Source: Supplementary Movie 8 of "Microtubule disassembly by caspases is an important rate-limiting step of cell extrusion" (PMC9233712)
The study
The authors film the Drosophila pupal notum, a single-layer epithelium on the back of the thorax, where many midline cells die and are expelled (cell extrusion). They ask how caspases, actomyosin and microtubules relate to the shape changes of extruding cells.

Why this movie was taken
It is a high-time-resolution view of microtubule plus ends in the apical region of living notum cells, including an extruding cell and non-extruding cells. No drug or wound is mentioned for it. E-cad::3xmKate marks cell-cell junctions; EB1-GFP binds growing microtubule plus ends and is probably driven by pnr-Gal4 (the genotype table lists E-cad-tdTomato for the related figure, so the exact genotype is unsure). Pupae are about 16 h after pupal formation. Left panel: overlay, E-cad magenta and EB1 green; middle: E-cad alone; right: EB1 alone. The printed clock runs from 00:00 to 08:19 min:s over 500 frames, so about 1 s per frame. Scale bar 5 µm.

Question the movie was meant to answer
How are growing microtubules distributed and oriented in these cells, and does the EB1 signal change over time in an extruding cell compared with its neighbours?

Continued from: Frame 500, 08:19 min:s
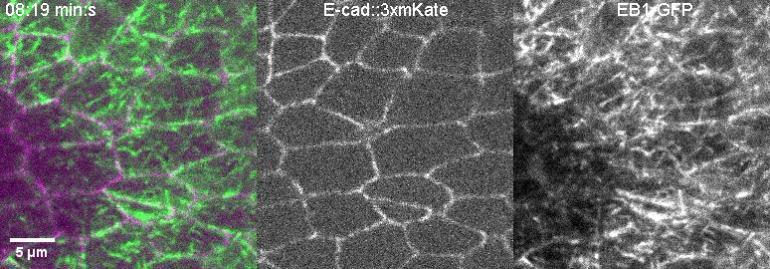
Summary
The notum epithelium keeps its cells joined by E-cadherin junctions while one small cell constricts and a dynamic microtubule network turns over in all its neighbours. The small cell's apical area falls from about 8.8 µm² at 00:00 to 6.5 at 04:06 and 5.1 at 06:20, continuously across focal shifts, while its large right-hand neighbour stays near 60 µm². From about 07:00 its outline dissolves into an E-cadherin haze; at 08:19 it is well below half its starting size but not yet expelled. An extruding cell in another movie of the study closes from a similar size at a similar rate. The oval and narrow cells shrink by about 15%, perhaps partly through focus.

EB1 streaks move at about 0.1 µm/s. Border tracks last tens of seconds because successive plus ends reuse them. Abrupt EB1 losses (01:49, 04:02, 04:33) coincide with changes in junction visibility, so they probably reflect focal jumps, not depolymerisation.

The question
Growing plus ends run mostly parallel to junctions close to cell borders (about 70% within 30°, near 47% farther inside, as expected by chance) and along the long axis of elongated cells. Both directions occur. In the oval–narrow pair, two thirds head for the tip abutting the EB1-poor cell.

The extruding cell's interior already has very few moving EB1 streaks in the first minutes, about a tenth of the density in neighbours, and this does not change as it constricts. Its diffuse EB1 is lower than in the cell above but similar to that in the right-hand neighbour. The movie therefore shows a streak-poor constricting cell, not the moment of loss. In another movie of the study, a fibrous, probably microtubule, signal drops in a cell before its main constriction and returns near closure, so the loss here probably preceded the movie. Whether it causes constriction is not tested, and the tiny area limits the count.

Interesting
First, elongated cells hold parallel tracks whose plus ends move toward their tips (03:40–04:30, 04:45–05:15). In embryonic epidermis, microtubule alignment follows cell shape, with EB1 comets zipping along boundaries (PMC5093320). The alignment is clear, its cause here a guess; stretching or laser-isolating cells could test it.

Second, on some borders plus ends diverge from one spot (00:55–01:40). Histoblasts show several outgrowths from one spot, perhaps small asters at apical Patronin foci (PMC8335404), so anchored minus ends may seed these tracks. Co-imaging Patronin would test this. Growth here seems slower than the 17 µm/min reported there, but fast comets may have escaped tracking.

Third, E-cadherin haze fills the small cell's apex as it closes. Folded or sinking junctions, or E-cadherin leaving the belt, could produce it. The rise is clear, its cause open; fast z-stacks would separate these.

